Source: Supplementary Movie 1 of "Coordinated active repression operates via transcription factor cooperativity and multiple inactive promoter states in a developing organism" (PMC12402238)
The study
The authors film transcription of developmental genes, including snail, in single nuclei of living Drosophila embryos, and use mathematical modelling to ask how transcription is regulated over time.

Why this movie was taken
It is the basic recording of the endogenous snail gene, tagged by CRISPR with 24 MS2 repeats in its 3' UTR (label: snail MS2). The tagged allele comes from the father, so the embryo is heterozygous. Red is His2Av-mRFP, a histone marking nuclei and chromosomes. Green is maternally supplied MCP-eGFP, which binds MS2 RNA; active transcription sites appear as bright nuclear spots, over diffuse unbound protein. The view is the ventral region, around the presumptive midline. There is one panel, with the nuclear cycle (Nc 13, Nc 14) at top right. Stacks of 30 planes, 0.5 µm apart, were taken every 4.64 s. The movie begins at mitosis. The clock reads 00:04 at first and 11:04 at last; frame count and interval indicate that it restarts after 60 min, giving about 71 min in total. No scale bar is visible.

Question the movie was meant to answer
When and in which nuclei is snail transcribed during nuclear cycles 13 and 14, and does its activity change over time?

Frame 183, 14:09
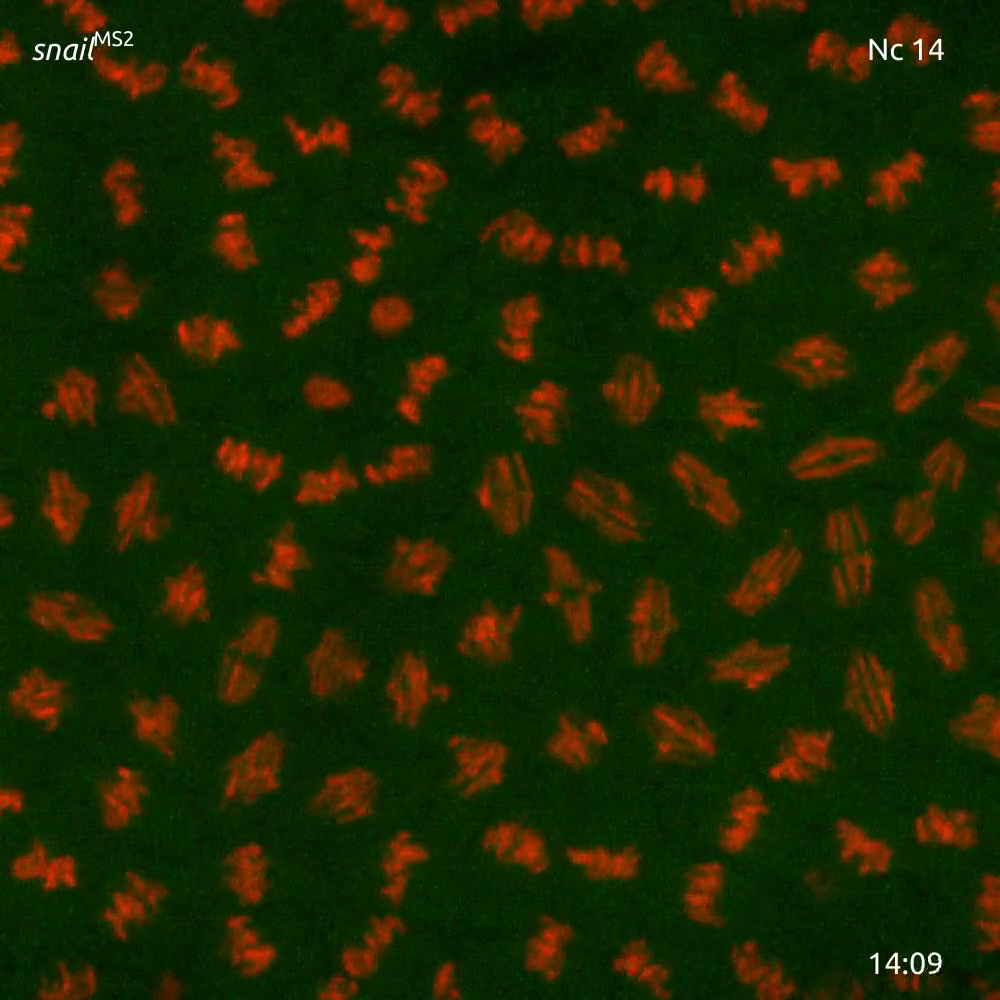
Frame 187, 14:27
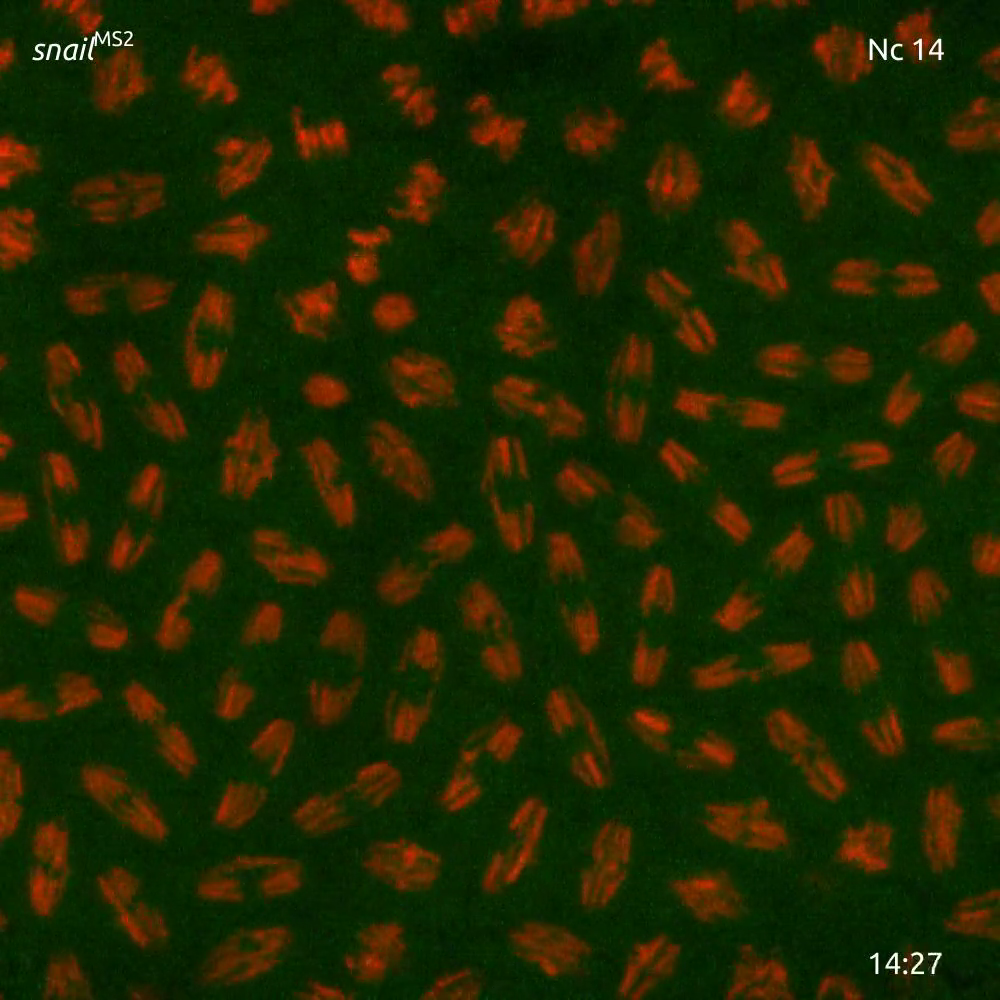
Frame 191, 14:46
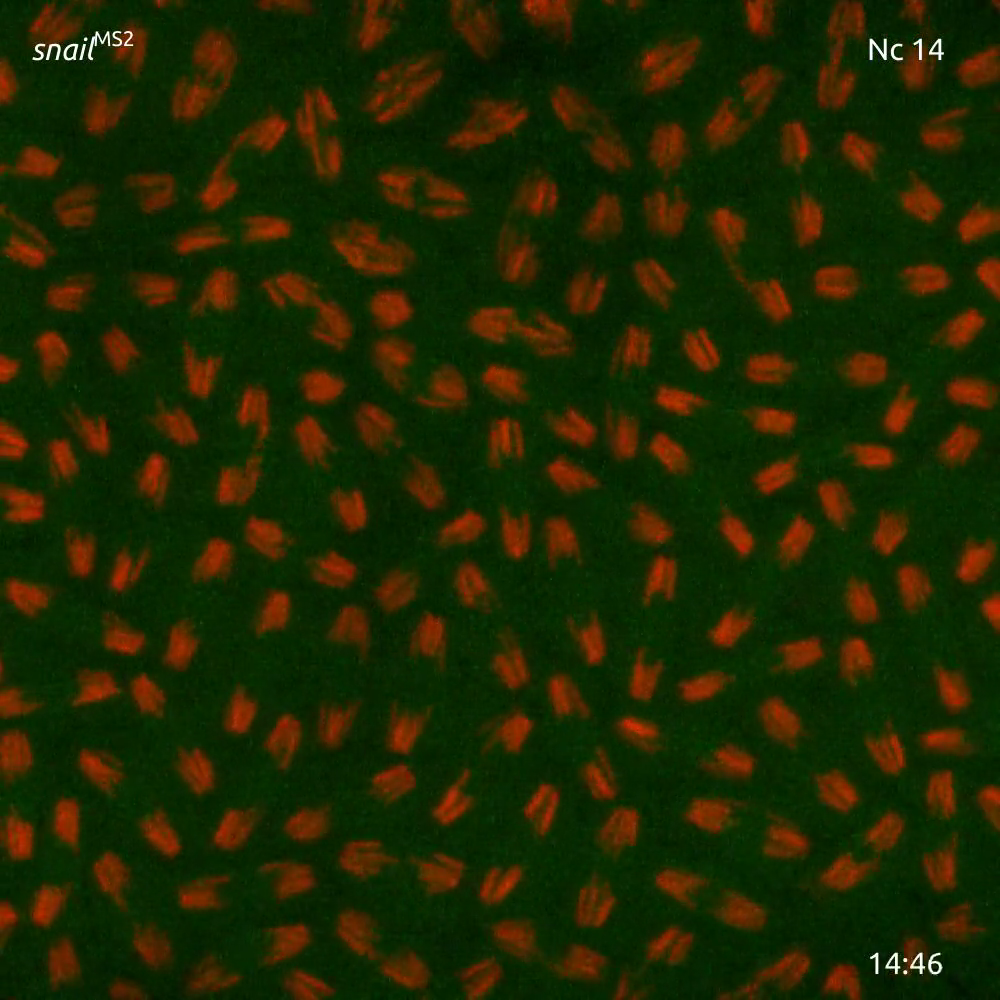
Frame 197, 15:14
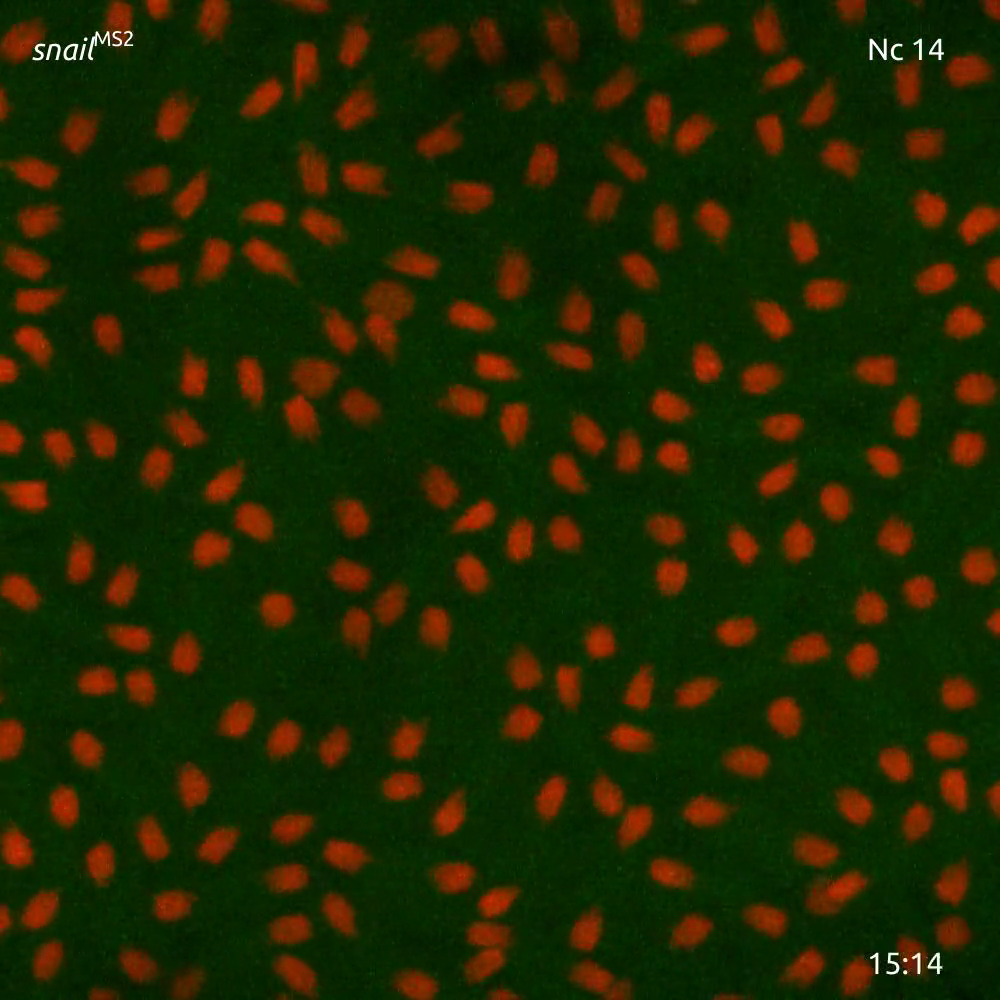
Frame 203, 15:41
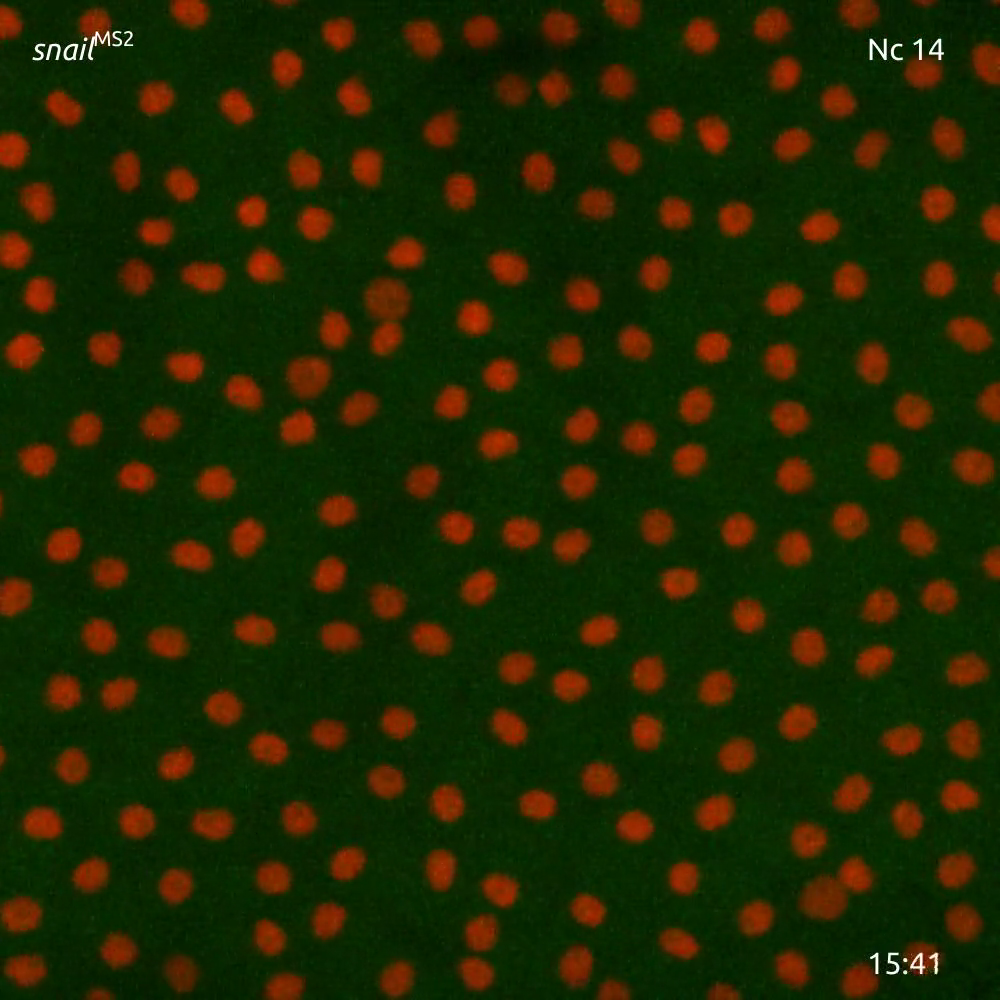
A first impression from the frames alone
One end of the midline is first into anaphase, last to lose snail spots and first to furrow. Frames: at one end of the leading band, plates open into strands first (about 13:50-14:09). The last snail-MS2 spots (32:33-36:34) also cluster toward this end, and the nucleus-poor gap opens there first (62:05-65:02). The notes report these three events separately. Inference: being developmentally ahead would predict earlier, not later, snail shutdown, so a simple time offset does not fit. If Snail represses itself, the last end to shut down might be expected to hold less Snail, yet it invaginates first. A graded activator input along the embryo axis could prolong transcription and hasten contraction together. Unequal imaging depth along the embryo could mimic the late spots.

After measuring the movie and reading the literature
Late snail spots are partly a brightness effect
In one fly embryo, the end of the belly strip that divides seconds earlier and folds minutes earlier also keeps snail spots visible longer, but its spots are brighter throughout, so a truly later switch-off is not established.

The first reader saw one end of the ventral midline lead in division, lag in snail shutdown and lead in furrowing, and asked what could make a tissue both ahead and late. In this one embryo all three signs lie on the right. The puzzling one is the weakest, and the tests that would settle it (depth-corrected traces, known orientation, further snail-MS2 embryos) cannot be run here.

Division first. Plates open soonest along the midline; the main gradient runs across it. Of 84 plates, 82 were timed: the right leads by about 4 s per field, 6-8 s in the midline strip, significant in only one of three strips tried. A decondensation clock gives 7 s. Mitotic wavefronts are established in this embryo.

Furrowing is on another scale. Midline nuclei leave the imaged depth at about 62.5 min on the right, 64.7 in the centre and 68.4 on the left. A lead of seconds cannot give six minutes by simple offset.

Snail spots need care. At fixed threshold they last longer on the right (38.7 versus 40.75 min, 56 core nuclei). But right-hand spots are about 25% brighter in early nc14 and about 20% brighter in nc13, before repression. After scaling, the trend is not significant (rho 0.18 or 0.05), and the half-decline shows no gradient. Several measurements go the other way: position predicts last-spot time given amplitude (0.48) better than amplitude does given position (0.15); scaled activity at 32-36 min stays higher on the right; the final tail is about two minutes later there. I put brightness as the main cause at about 60%; a real delay of one to three minutes is not excluded. Optics contribute, since green background also rises about 6% outside the snail domain.

Across other movies, the end dividing first also furrows first in four of five (3, 4, 6, weakly 7); Movie 5 has no net mitotic lead. This was called after seeing the movies and is explicable by window position. Reporter spots show no consistent persistence at the furrow-first end. In the single Snail-protein movie, an early excess at the leading end is gone by frame 35.

The paper pools nuclei along the axis; no axial analysis was found in the passages and Figs 1-3 examined. Figs 4-6 were not opened.

Seen: a small mitotic lead, a large furrow lead, brighter and longer-visible spots at one end. Untested: any cause. The contradiction, and the graded activator offered to resolve it, are not supported by what can be measured here.

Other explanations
Graded activator along the axis prolonging transcription and hastening contraction (about 15%). FOR: brighter spots, slightly earlier first spots (rho -0.29, p=0.0025), wider active domain, surviving tail difference and earlier folding on the same side. AGAINST: no half-decline gradient; in reporters, Movies 4 and 6 have fewer or dimmer late spots at the furrow-first end, Movie 7 slightly brighter, Movie 5 flat. Reporters are not the endogenous gene, so this is weak evidence. Twist and Dorsal were not imaged.

Optics or tilt (partial contributor, about 45%, not exclusive of the others). FOR: diffuse green is about 6% higher on the right, also outside the snail domain; nc13 shows the same sign. AGAINST: the spot gradient is larger than the raw background gradient (black level unknown) and red is almost flat along x.

Snail protein gradient ordering the fold (about 5%). Not measurable in this embryo. In the single Snail-Llama movie, mesoderm signal is slightly higher early at the end that divides and furrows first (56 vs 49, frame 24) and flat by frame 35. This may only reflect earlier nuclear re-formation.

Simple time offset: predicts a shutdown lead of seconds, undetectable; fails for furrow minutes.

Chance agreement of three two-way directions in one embryo: one in four if independent.

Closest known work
PMC12402238 (source, opened): same allele; wide spread of repression onset between nuclei; nothing found on axis position or furrow timing.

PMC3813724 (opened, passages) is the nearest outside paper: mitotic wavefronts with an anaphase-onset marker cross the syncytial embryo in cycles 9-13. Same: ordered anaphase. Differs: no transcription or furrow timing in the passages read.

PMC3325263 (opened, passages): furrow mechanics; no axial furrow order tied to mitosis or snail in passages read.

PMC7054018, PMC9081377, PMC5693868: seen in search only.

Left as possibly new: only the directional match of mitotic lead and furrow lead. Five searches found no report of it, which does not show absence.

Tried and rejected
First anaphase method (object widening) failed: 3-4 plates passed; replaced by decorrelation, 82 of 84 timed. Last-spot time against nearest mother's anaphase time, n=48: rho -0.24, p=0.10 raw; -0.04 scaled. Neighbour correlation of last-spot residuals -0.06: no local structure. Identical successive frames: none flagged. Bleaching: green falls about 15% overall, similarly on both sides. Reporter brightness as an activator test: inconsistent between embryos. Not run: depth correction, z-position, axis orientation, other snail-MS2 embryos (data not available).

